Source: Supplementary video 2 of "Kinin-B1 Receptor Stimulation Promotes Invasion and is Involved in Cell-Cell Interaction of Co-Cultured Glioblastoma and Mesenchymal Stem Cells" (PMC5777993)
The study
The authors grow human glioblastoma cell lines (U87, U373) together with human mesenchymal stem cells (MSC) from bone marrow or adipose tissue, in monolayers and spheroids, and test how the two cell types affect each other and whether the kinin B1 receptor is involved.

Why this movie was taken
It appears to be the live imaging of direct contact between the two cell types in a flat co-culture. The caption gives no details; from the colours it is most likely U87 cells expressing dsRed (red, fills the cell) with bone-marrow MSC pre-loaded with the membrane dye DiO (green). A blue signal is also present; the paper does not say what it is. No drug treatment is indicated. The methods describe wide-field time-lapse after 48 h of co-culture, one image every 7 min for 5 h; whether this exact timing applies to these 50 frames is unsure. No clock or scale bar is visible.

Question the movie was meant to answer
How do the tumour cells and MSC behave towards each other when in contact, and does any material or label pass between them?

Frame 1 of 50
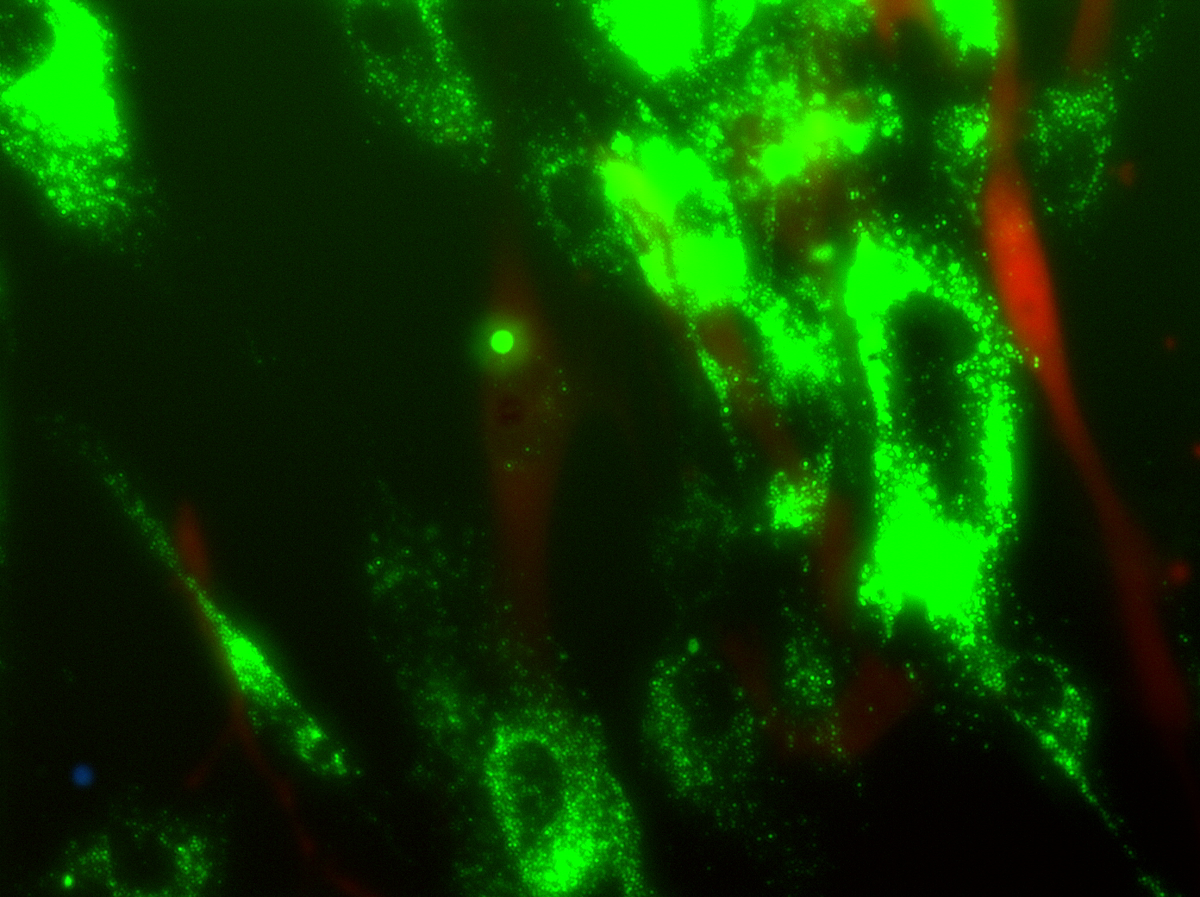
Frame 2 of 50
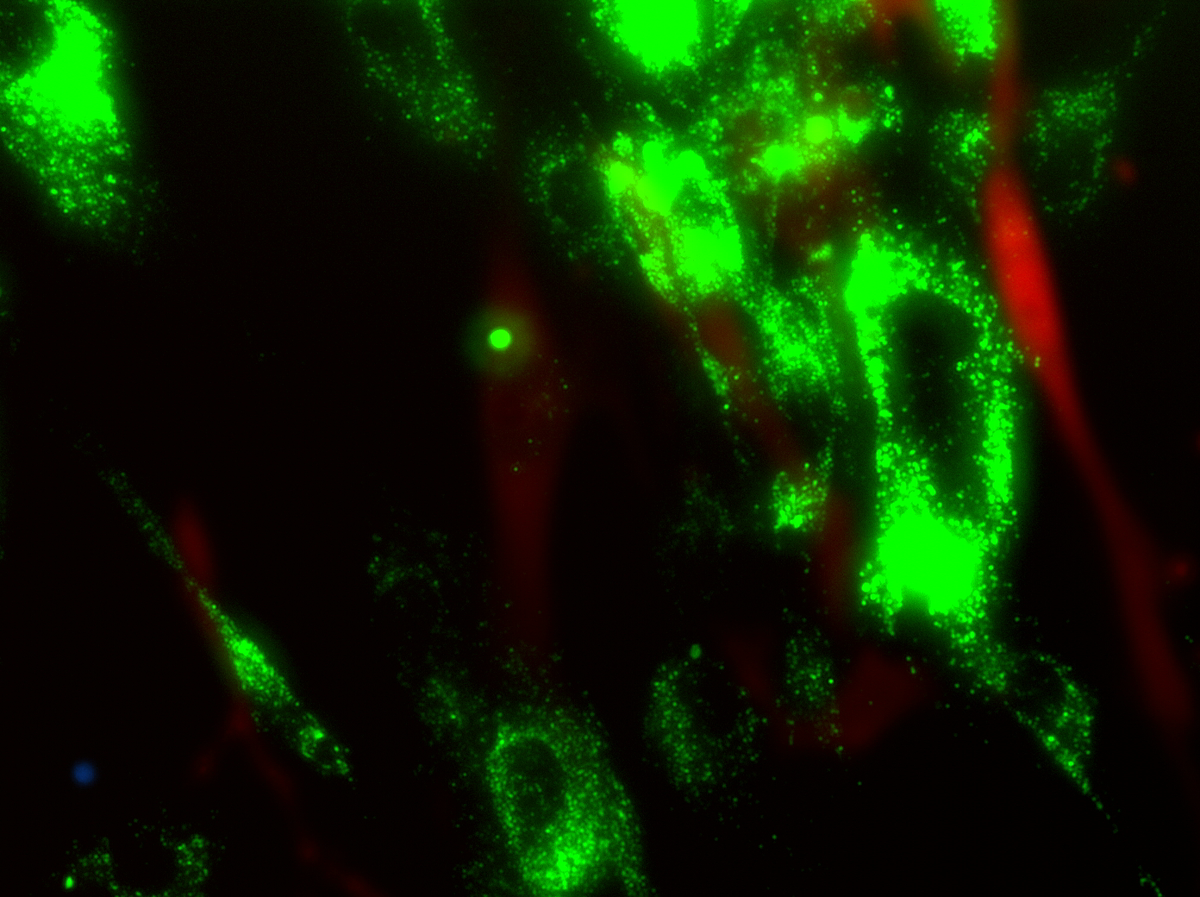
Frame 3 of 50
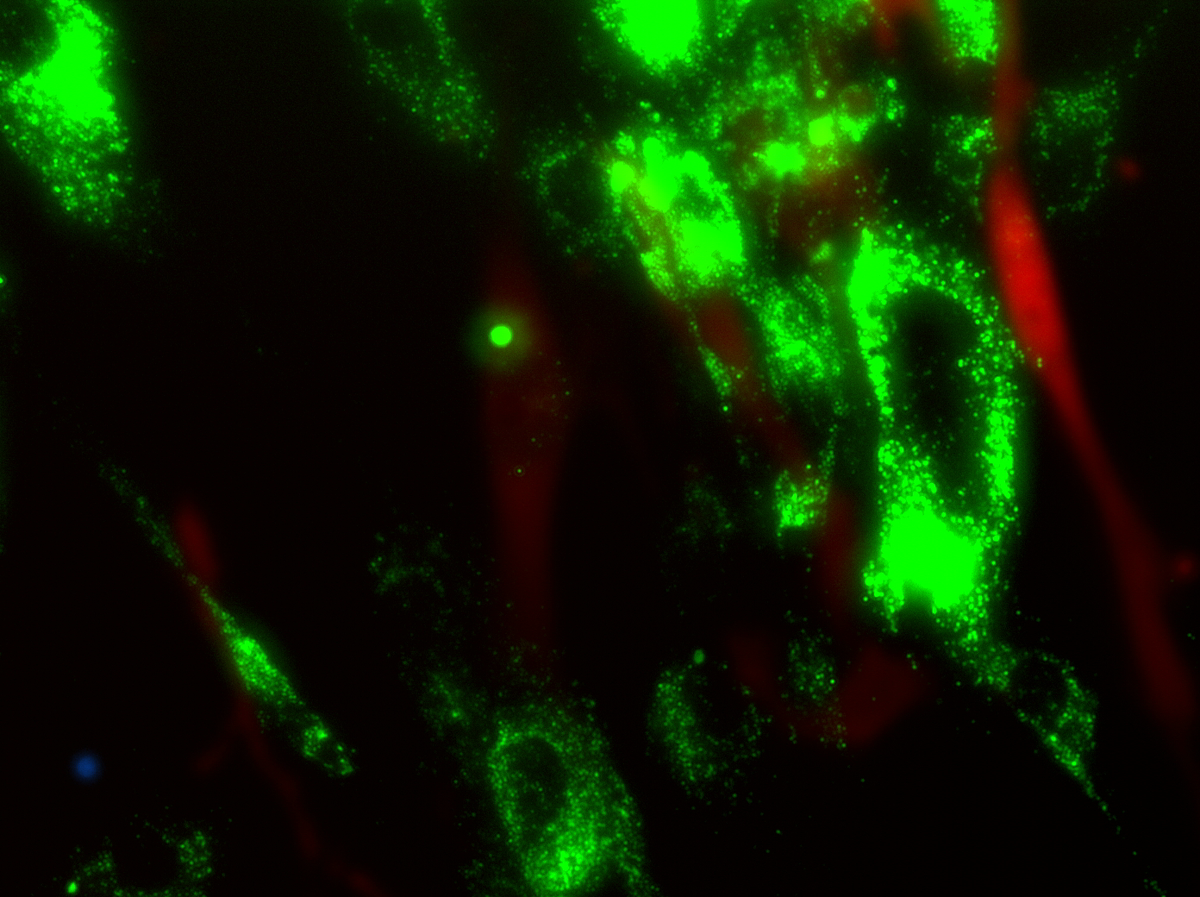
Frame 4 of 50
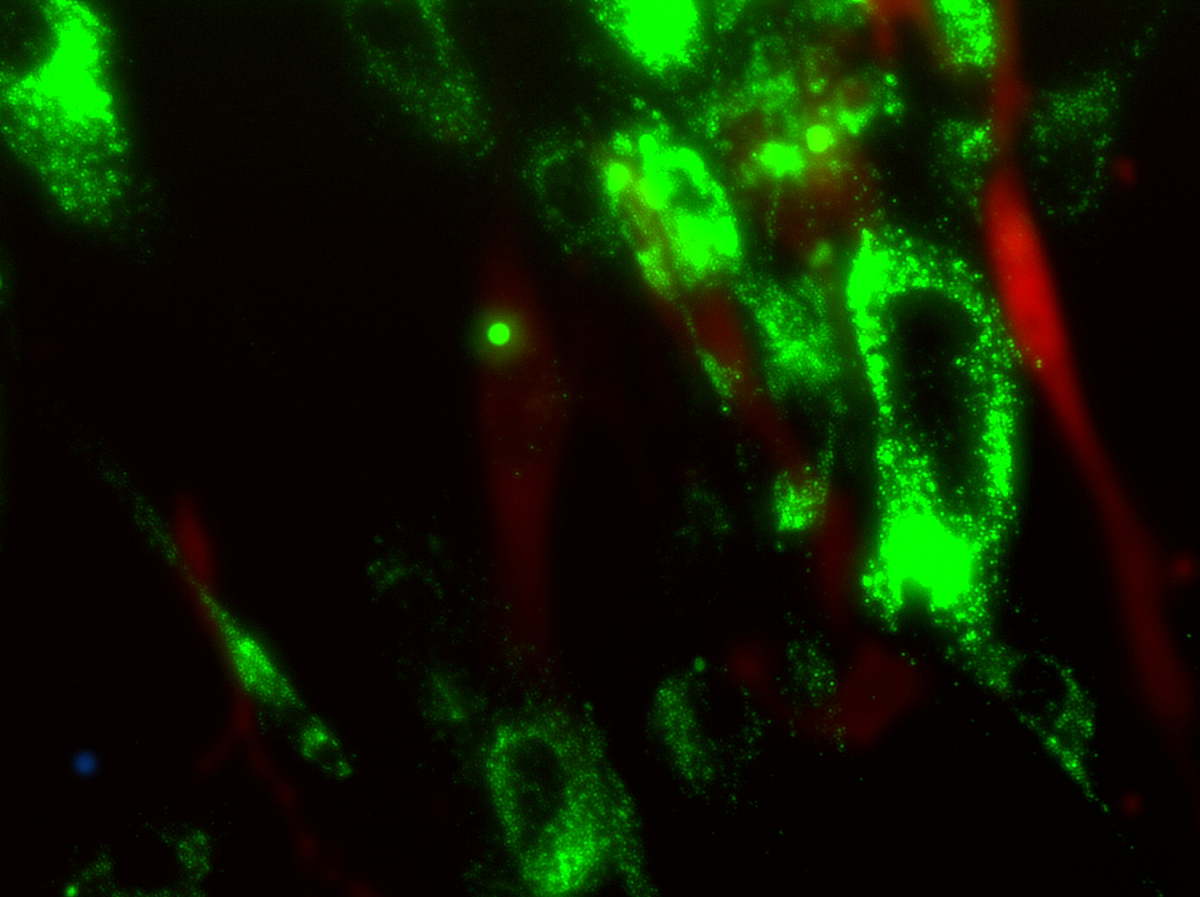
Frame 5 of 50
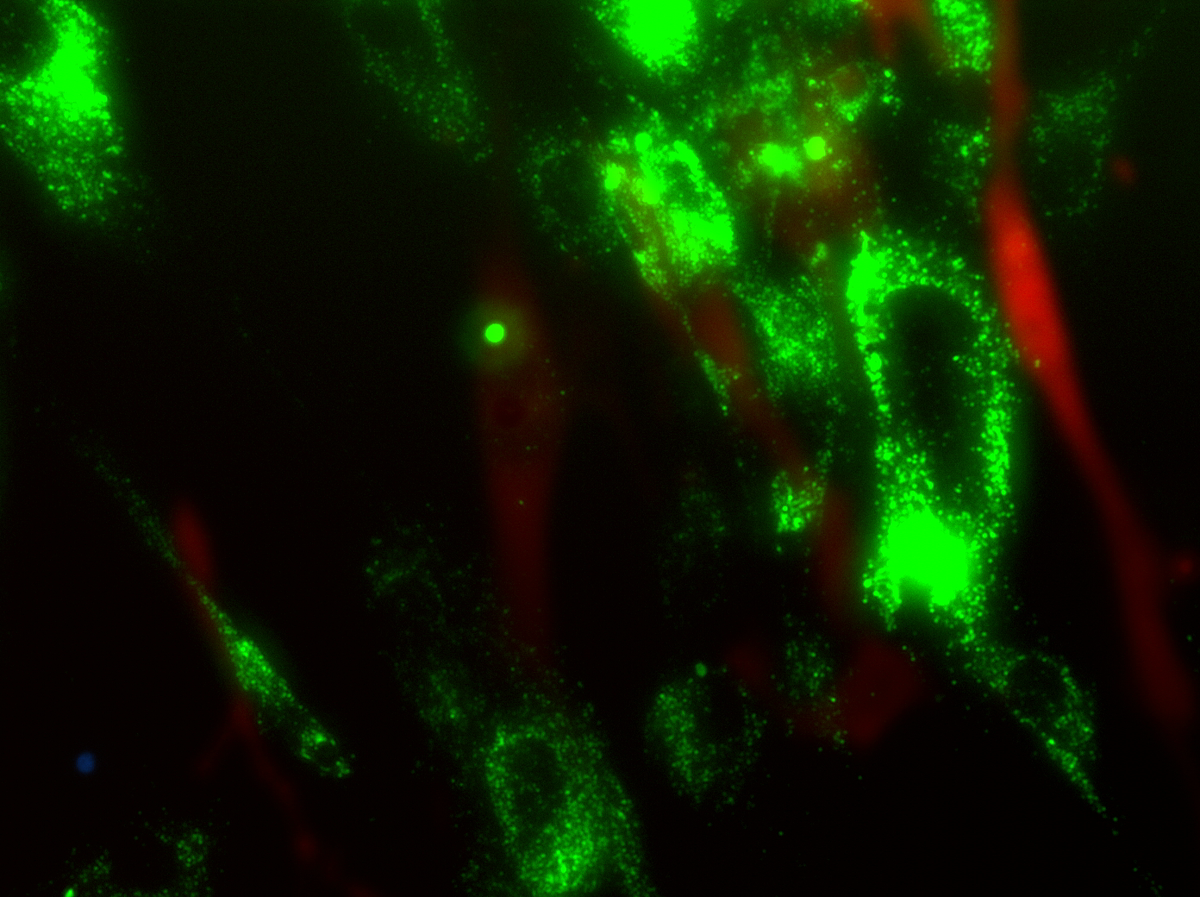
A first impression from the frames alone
One of three nucleated lobes carries most of the DiO together with dsRed: possible double-labelled cell. Seen: while the mass compacts from an irregular patch into three nucleated lobes, a broad DiO haze with denser patches stays over one lobe until it fades, and the other lobes have only a few puncta. Inference: this lobe could be a tumour cell that took up much MSC membrane, a tumour-MSC hybrid, a cell-in-cell pair, or an MSC stacked on tumour cells. A lobe-restricted pattern is hard to explain by random surface debris, but overlap is not excluded. One nucleus per lobe argues against simple fusion into one lobe unless nuclei also overlap.

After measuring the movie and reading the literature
One tumour-cell lobe carries stem-cell dye
In a clump of three nucleated red lobes, only one lobe has a broad patch of stem-cell membrane dye over it, but this flat movie cannot show whether that dye is inside the cell or lies on or under it.

What could not be tested comes first. Whether the dye and dsRed share one cell needs depth, a soluble MSC marker or nuclear tags, and this wide-field movie has none. The claim is therefore about overlap, in 1 of 3 lobes of 1 cluster.

That overlap is real. Nuclear stain leaks into green at about 0.41 and dsRed does not leak measurably. After correction, the left, middle and right nuclei read 50, 2 and 0 at frame 38 and 16, 1 and 1 at frame 50. Most other red cells in the field read near zero, with exceptions in an upper-right cell and one spindle cell carrying a bead. Two puncta between the lobes are genuine DiO. Earlier, the middle third of the mass is also green, so the restriction is clear only once the lobes form. The red mass compacts without gaining total dsRed.

Three measurements bear on what the dye is. It sits over the nucleus, not around it, at frames 30-37, then moves about 16 pixels away. Its bright core stays inside the red outline at 10 of 10 frames, which suits uptake. Yet it has tails, and one runs past the red edge, which suits material lying on or under the cell. Co-movement does not help, because neighbouring MSC haze and puncta drift too. I therefore lean to MSC material on or under the lobe (about 50%) over uptake (about 30%); engulfment of a whole MSC (10%) and fusion (8%) are less likely but not excluded. The lobe loses green faster than reference MSC after frame 41, for reasons untested.

Video 1 gives no second case: 0 of 3 red objects, including one rounded cell. It does show 1 red cell overlapped by a DiO-positive MSC with its own nucleus, a warning that apparent double label can be stacking. The first reader's point that one nucleus argues against fusion is moderate, since nuclei may merge.

The source paper, the nearest known work, already counts dsRed/DiO double-positive cells, shows a similar rounded cell in Fig. 3A and says fusion, entosis and vesicle transfer were not separated. Earlier work shows DiO passing between MSC and partner cells mostly without fusion, and tells fusion from entosis with nuclear tags. Only this lobe's time course is unreported. It is an ordinary, unresolved case of a known class.

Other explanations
1. Internalised MSC membrane in a tumour cell (about 30%). For: core inside one red outline for all tested frames, one visible nucleus. Against: DiO already present at frame 1, uptake never seen; tail beyond the red edge.

2. Cell-in-cell or engulfed MSC remains (about 10%). For: compact DiO body in the red outline. Against: no second nucleus; red is not excluded there (133 vs lobe mean 108 at frame 37).

3. Tumour-MSC hybrid (about 8%). For: strong dsRed and DiO at one nucleus. Against: one nucleus, no fusion seen, DiO not spread round the cell. A hybrid with a merged nucleus is not excluded.

4. Crosstalk (under 2%): excluded.

Not decisive: nearby haze and MSC puncta drift 39-48 px down while the lobe's red and DiO drift 49-60 px, so moving together does not prove one cell. Nucleus M dims in red (119 to 72, frames 38-50) and may belong to another cell.

Fading to frame 37 is mostly bleaching: lobe 172 to 53, references 173 to 51 and 156 to 53. Against a pure bleaching account, the lobe then falls faster (55 to 29, frames 41-50) while these references hold at 58 to 55 and 59 to 48; focus is a possible cause, untested.

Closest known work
PMC5777993 (source, opened) is nearest: same cells and labels, same double-labelled class, same unresolved ambiguity. What is left as new is only the time course of one unreported lobe.

PMC4175751 (opened): MSC and HL-1 cardiac cells; over 90% of MSC gain DiO but under 9% gain a cytoplasmic dye, so DiO double label need not mean fusion. Different partner cell, flow cytometry.

PMC5101832 (opened): MSC-ESC fusion versus entosis told apart by time-lapse and nuclear tags; the inner cell sits in a large vacuole. Different cells; those markers are missing here.

PMC5421945 (opened): same group, DiO-MSC with U87dsRed; passages read concern invasion.

PMC6412741, PMC5795285, PMC6406489 (not opened, abstracts): rare breast cancer/MSC double-fluorescent hybrids.

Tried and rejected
DsRed bleed into green: rejected. Blue bleed: real (0.41), corrected. Co-movement as proof of one cell: rejected. Red-green pixel correlation as proof: not used; it falls from about 0.65 to 0.11 and thickness alone can produce it. Tracking of three nuclei before frame 33: failed. My first choice, dye attached to or taken up by the tumour cell (45%): split and changed after checks, which show a tail past the red edge. Counting DiO pixels outside the red contour: contaminated by neighbours, not used. Hole at the nucleus as a general MSC trait: not claimed, seen in only 1 of 2 MSC measured.

